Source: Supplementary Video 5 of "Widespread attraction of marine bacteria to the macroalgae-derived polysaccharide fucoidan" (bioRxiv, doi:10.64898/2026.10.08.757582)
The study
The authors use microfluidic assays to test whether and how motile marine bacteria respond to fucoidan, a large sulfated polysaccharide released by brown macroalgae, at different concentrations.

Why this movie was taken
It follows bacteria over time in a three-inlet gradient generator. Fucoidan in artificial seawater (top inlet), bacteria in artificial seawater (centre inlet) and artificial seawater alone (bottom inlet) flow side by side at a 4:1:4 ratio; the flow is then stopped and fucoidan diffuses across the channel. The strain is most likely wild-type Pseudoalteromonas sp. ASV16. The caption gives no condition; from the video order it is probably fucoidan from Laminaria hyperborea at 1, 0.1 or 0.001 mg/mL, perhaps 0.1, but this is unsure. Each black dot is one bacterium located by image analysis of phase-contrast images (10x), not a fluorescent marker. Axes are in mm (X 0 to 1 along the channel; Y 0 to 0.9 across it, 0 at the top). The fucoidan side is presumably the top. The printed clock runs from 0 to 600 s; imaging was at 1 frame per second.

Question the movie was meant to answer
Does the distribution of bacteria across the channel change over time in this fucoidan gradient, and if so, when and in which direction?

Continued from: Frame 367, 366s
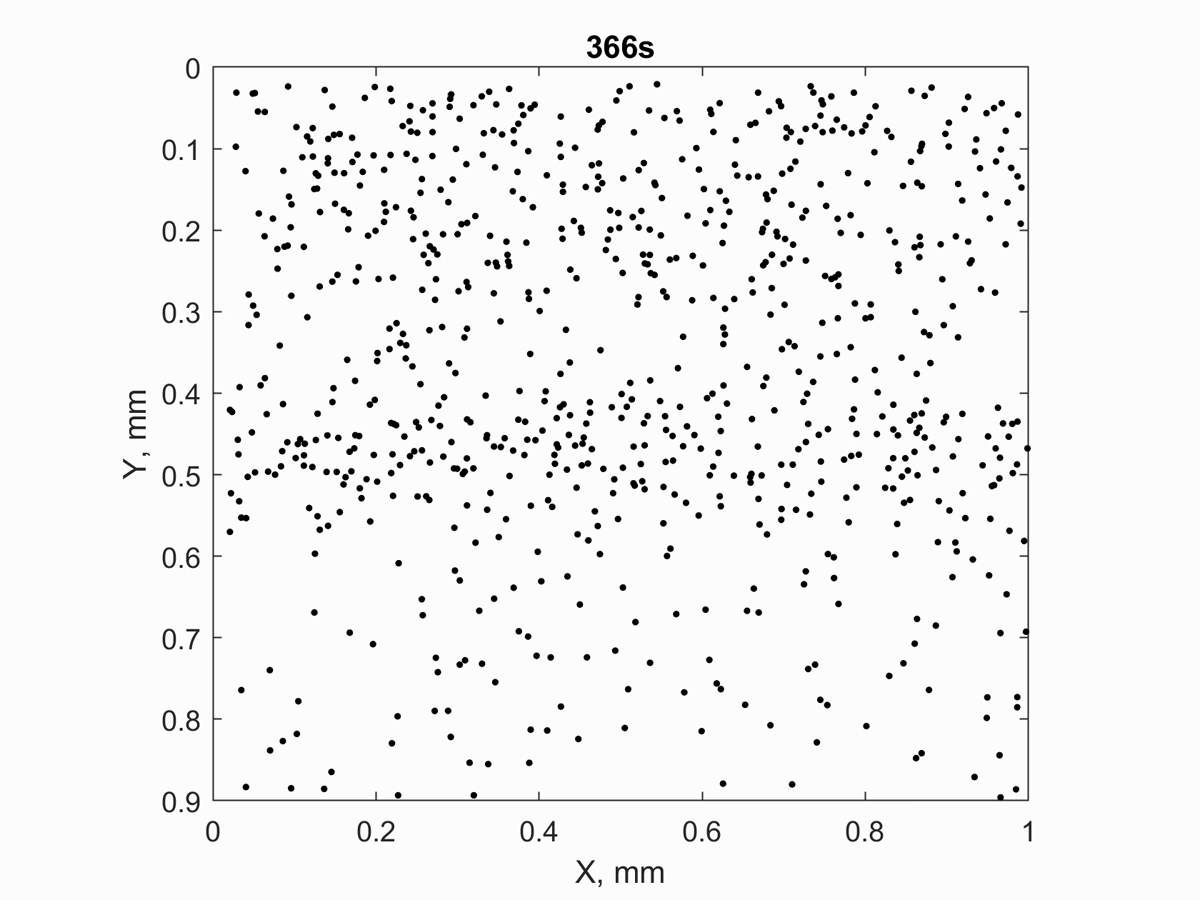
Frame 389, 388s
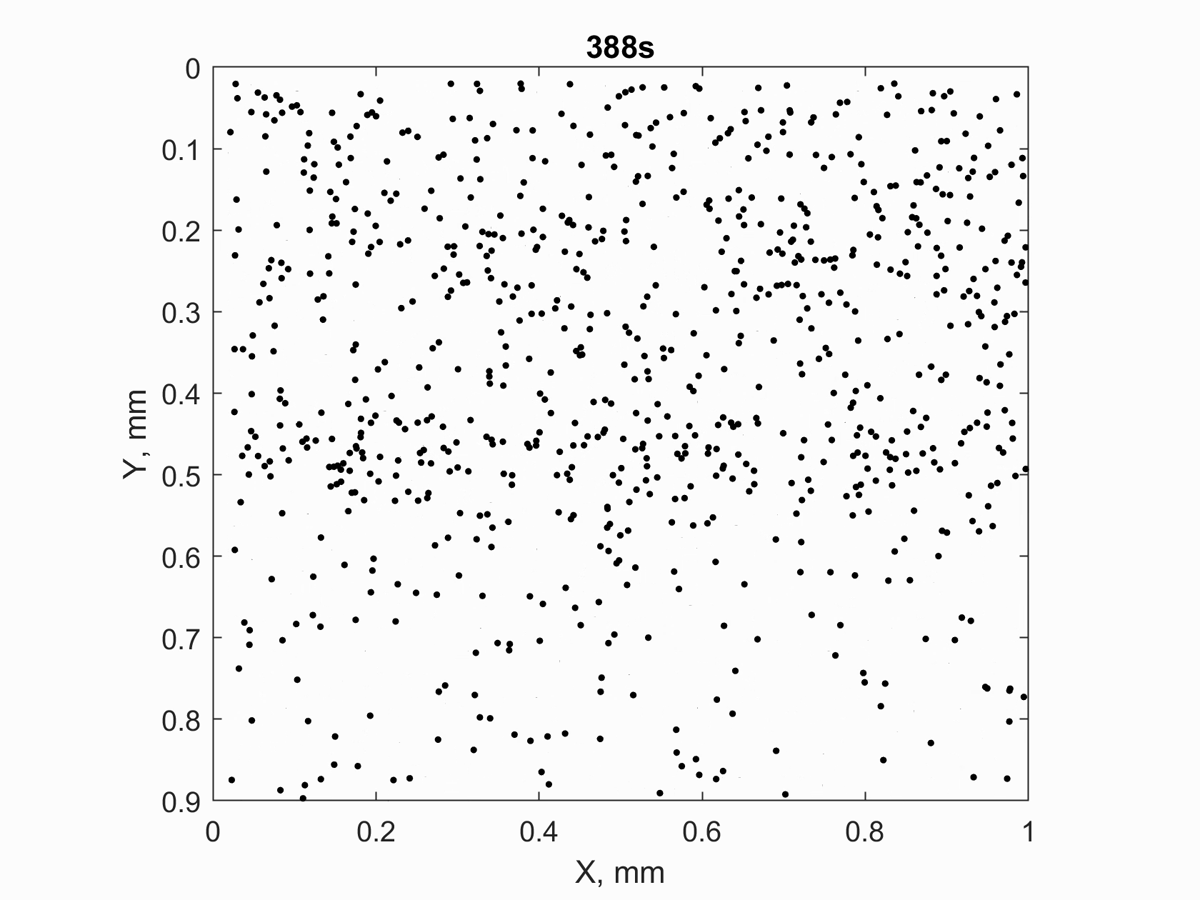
The bacteria again show no net redistribution: the fucoidan flank stays more than twice as dense as the seawater side, where detections remain near 110–140 without a trend. Cells fill the 0.3–0.4 mm zone from about 372 s and have thinned somewhat there by 388 s, another passing swing of running and reversing swimmers.

The central band is also turning over. A gap roughly 0.1 mm wide opens across part of it at 370 s and is largely filled by 372 s, which would need swimming at about 25 µm/s or more, plausible for marine bacteria, although cells moving in and out of focus could contribute. This supports the view that many band cells are swimmers, with non-swimmers only part of it.

Cells become more numerous just beyond the band at about 376–380 s, then thin again, so the ragged margin noted earlier was probably fluctuation rather than the step smoothing as fucoidan diffuses. Slower swimming in fucoidan remains untested.

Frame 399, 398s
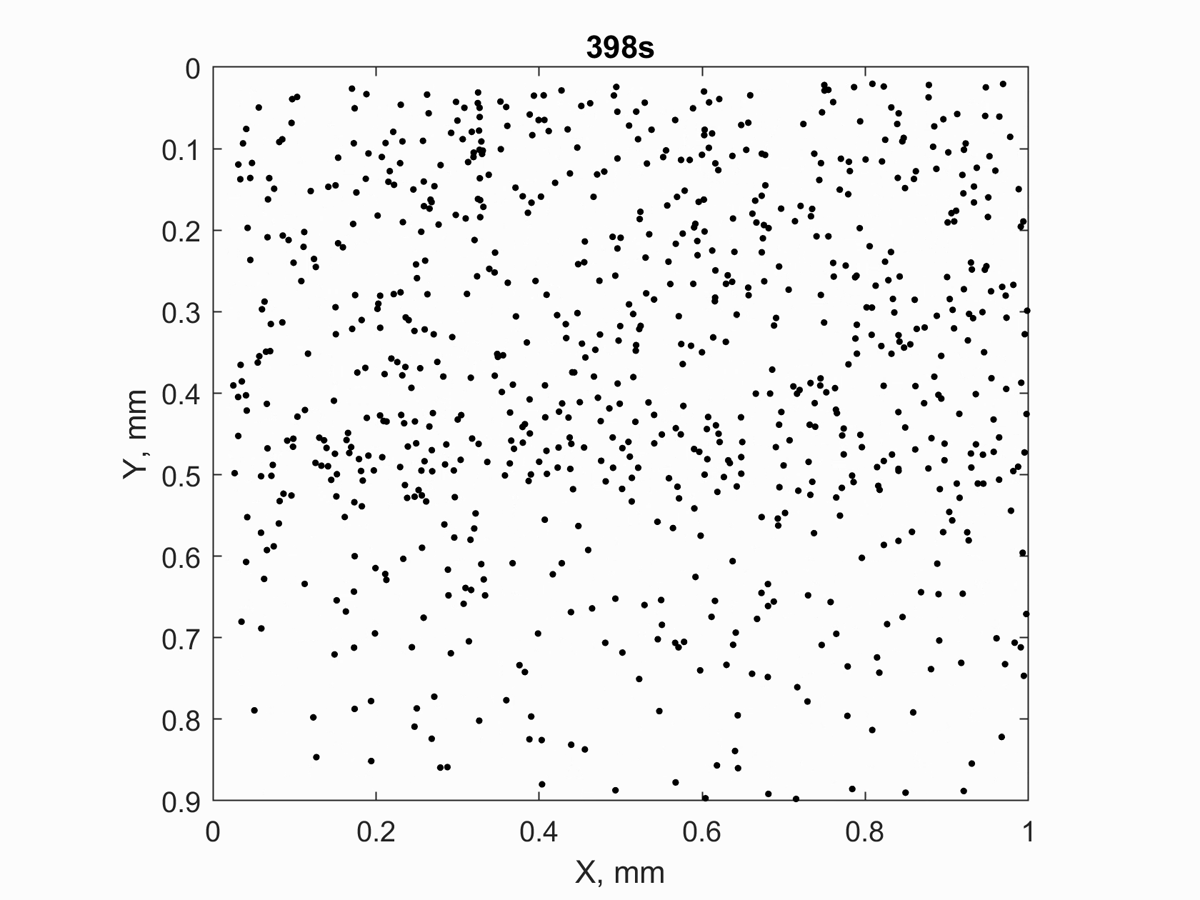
The bacteria keep their bias toward the presumed fucoidan side without any net transfer. That flank stays nearly three times as dense, while seawater-side detections remain near 110–130, within the recent range and without a clear trend. Ten seconds is brief compared with the near-minute that swimmers took to repopulate the seawater side, so this adds persistence rather than a new test.

Turnover on the fucoidan flank is fast. A loose crowd forms at 0.3–0.4 mm by 390 s and spreads out over the next few seconds, leaving that zone more evenly filled at 398 s. Other local groups vanish within 2 s, which fits swimming at tens of micrometres per second, although cells passing through focus would look similar.

The band's fucoidan-facing margin therefore looks less distinct, but earlier fillings reversed, so this does not yet show a broadening gradient. A small group near 0.52 mm persists from 396 to 398 s, consistent with some band cells being non-swimmers.

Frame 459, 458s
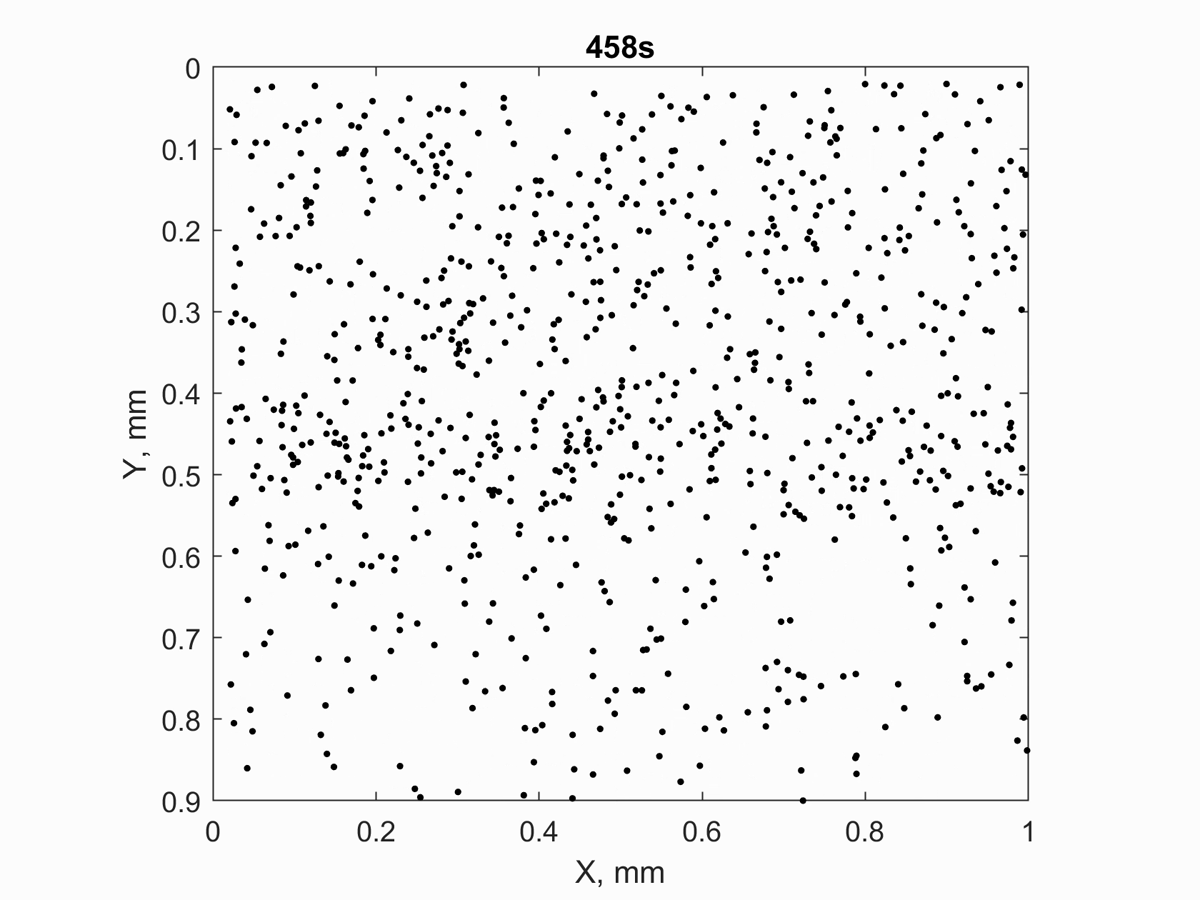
The bacteria begin to spread back into the seawater side, and the bias toward the presumed fucoidan side weakens. Cells increase first at 0.6–0.7 mm, by about 416–420 s, and then at 0.7–0.8 mm from about 430 s. Seawater-side detections climb from about 120 at the start to about 150–170 after 440 s and stay near there, apart from short dips. The fucoidan flank keeps about 400–415 cells, so its density advantage falls from almost threefold to about twofold.

The outward order suggests swimmers crossing mid-channel rather than a uniform change in detection. The fucoidan side loses fewer cells than the seawater side gains, however, and total detections rise slightly, so some swimmers probably come into focus. A weakening, spreading fucoidan gradient would make crossings more common, because the relative change in concentration that cells meet at mid-channel shrinks. Another swing of swimmers, like the rise and fall around 200 s, could look similar.

The central band stays in place, so no sideways flow carries the cells.

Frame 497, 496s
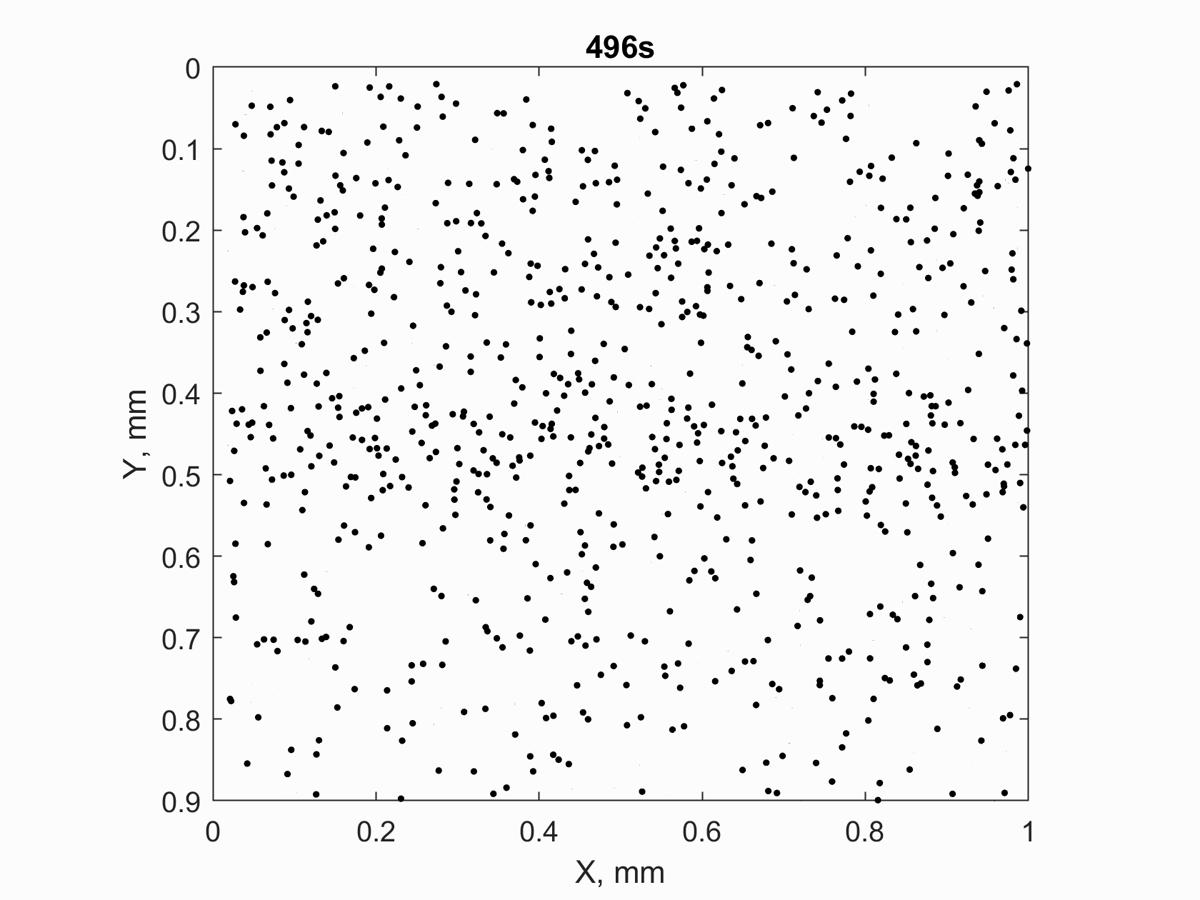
The bacteria still favour the presumed fucoidan side, but the difference between flanks continues to narrow slowly. Seawater-side detections fluctuate around 145–185, dipping near 484 s and recovering to about 168 by 496 s, and average slightly more than at the start. Meanwhile the fucoidan flank ends about 5% thinner, so its density falls from twice to about 1.8 times that of the seawater side.

The increase of the last interval has therefore held, which makes a passing excursion less likely. Spreading fucoidan is a plausible cause: as polymer reaches the seawater side, the relative change in concentration across mid-channel shrinks, and with it any bias. Slow mixing without any bias would also narrow the difference.

The outermost 0.1 mm on the fucoidan side thins to under 60 cells at 484 s and refills within 4 s, so the swimmers remain active. The central band stays at about 0.4–0.55 mm, with no sign of sideways flow.

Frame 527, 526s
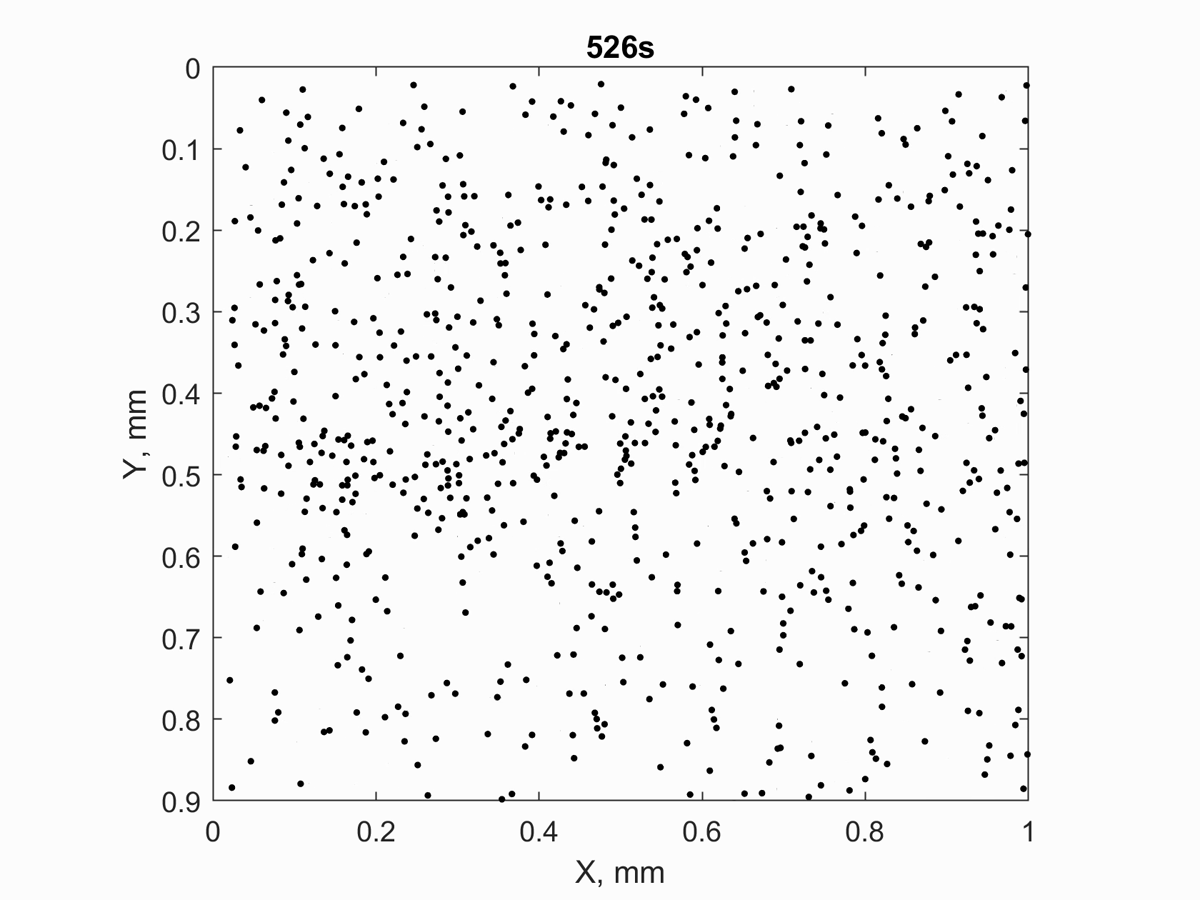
The bacteria keep a reduced bias toward the presumed fucoidan side. The flank there stays roughly 1.8 times as dense as the seawater side, where detections remain near 150–180. The narrowing has therefore neither reversed nor clearly progressed here. This fits a weakening bias as fucoidan spreads, but a long-lived swing of swimmers would look similar.

Within the fucoidan flank, swimmers move inward late in the interval. The 0.3–0.4 mm zone goes from about 85 to 120 cells, while the outermost 0.1 mm thins. Cells therefore appear to be redistributed within that flank rather than exported across mid-channel.

The central band, compact at about 506 s, loses its fucoidan-facing margin by 526 s and is hard to pick out along one end of the field. Swimmers filling in beside it probably account for much of this. Earlier blurring reversed, so this alone does not show the gradient broadening.

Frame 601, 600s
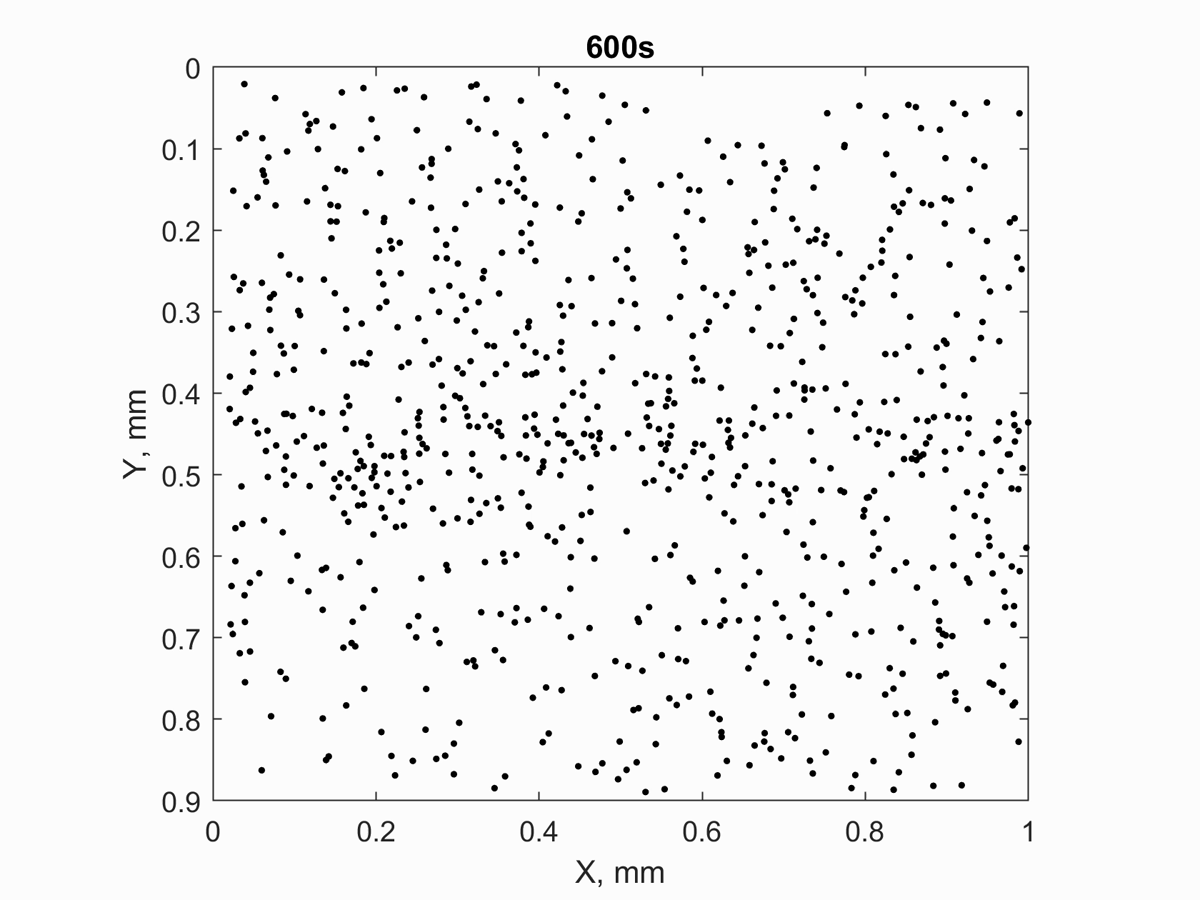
The bacteria end the ten minutes with a weak, largely relaxed bias toward the presumed fucoidan side. Seawater-side detections rise from about 175 to about 200, reaching 215 at the end, and the fucoidan flank falls to about 330–345 cells, so it is only about 1.3 times as dense. The seawater gain and fucoidan-side loss are of similar size, which fits swimmers crossing over.

The fucoidan flank has also changed shape. It now thins toward its edge and is densest at 0.3–0.4 mm, whereas it was fairly even around 300–350 s. Cells following a gradient that has spread outward from mid-channel would not be expected to leave the fucoidan-rich edge, so falling attraction with mixing, or a preference for intermediate conditions near the centre, is more likely. A spreading, shallower fucoidan gradient would explain the loss of bias and would fit chemotaxis; slow mixing alone would give the same decline.

The central band is distinct again but slightly wider than before, close to the 20–30 µm of spreading expected of non-swimming cells in ten minutes.

Overall, the strong early asymmetry was transient, it rebuilt in part between about 215 and 300 s, and it faded from about 400 s. This supports attraction without proving it: a no-fucoidan control and tracks are needed.

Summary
Motile marine bacteria, probably *Pseudoalteromonas* ASV16, compare chemical concentrations as they swim and bias their runs, as known in related species. They start dispersed, with nearly equal numbers on the two flanks (0 s) and a denser central band. Swimmers move outward on both sides by 18 s, but only the presumed fucoidan side keeps its numbers. From 34 s cells gather there, while the seawater side falls from roughly 250 detected cells to fewer than 20 at 92 s. The fucoidan-side population then spreads back to the band. From about 120 s swimmers cross and repopulate the seawater side, reaching 170–200 cells at about 175–215 s, when the fucoidan flank is only 1.5 times as dense. The bias then partly rebuilds: the seawater side falls again, and the ratio climbs to about threefold at 296–366 s. It declines from about 400 s to about 1.3-fold by 600 s, as expected of a fading gradient or slow mixing. Individual cells turn over throughout. The central band persists, probably a mix of non-swimmers and crossing swimmers.

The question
Yes, for the distribution; the cause is only partly answered. Bacteria shift toward the presumed fucoidan side: the difference appears by 18–34 s, is strongest at 80–106 s (more than twentyfold in density), nearly relaxes by about 200 s, returns to about threefold near 300–366 s, and is weakest at 600 s. The flanks start balanced, and separation recurs after near-levelling, which is hard to explain by slow mixing of uneven loading, so attraction is the likeliest reading. In four of the study's five such gradient movies, including this one, cells first favour the same side; in another they first favour the opposite side, less strongly. Their conditions are not labelled, so an early transient alone cannot prove attraction. Sloshing swimmers, uneven detection, slower swimming in fucoidan or a companion molecule remain possible, and the gradient, concentration and fucoidan side are not shown. A no-fucoidan control and swapped inlets would be needed.

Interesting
1. The bias peaks twice, strongly at about 80–106 s and again, more weakly, at about 300–366 s. The first peak might be a wave of swimmers or a response to a small companion molecule that mixes away, and the second a response to the slower polymer; a strain named ASV16 is known to prefer large laminarin polymers over small fragments [PMC10700628]. A damped sloshing of the population is also possible. Confidence is high for the two peaks and low for the cause. Replicates, size-fractionated fucoidan and tracer dyes would test this.

2. The central band persists for ten minutes while swimmers cross it, drifting along the channel but not across it. It probably contains a non-motile subpopulation, perhaps damaged cells or a distinct physiological state. Confidence is moderate, because many of its dots turn over, increasingly so late on. Single-cell tracking, flagellar staining and a non-motile mutant would test it.

3. Biased cells do not stay packed at the fucoidan-side edge. They spread evenly across the flank, and by 560–600 s they are densest beside the central band. Another movie of the study, condition unlabelled, holds cells on one side longer and then shows the same inward shift. Cells may sense gradients mainly at mid-channel, or the attraction may fade as the polymer spreads. Confidence is high for the pattern and low for the cause. Tracks of speed and reversals in uniform fucoidan and in measured gradients would separate these.

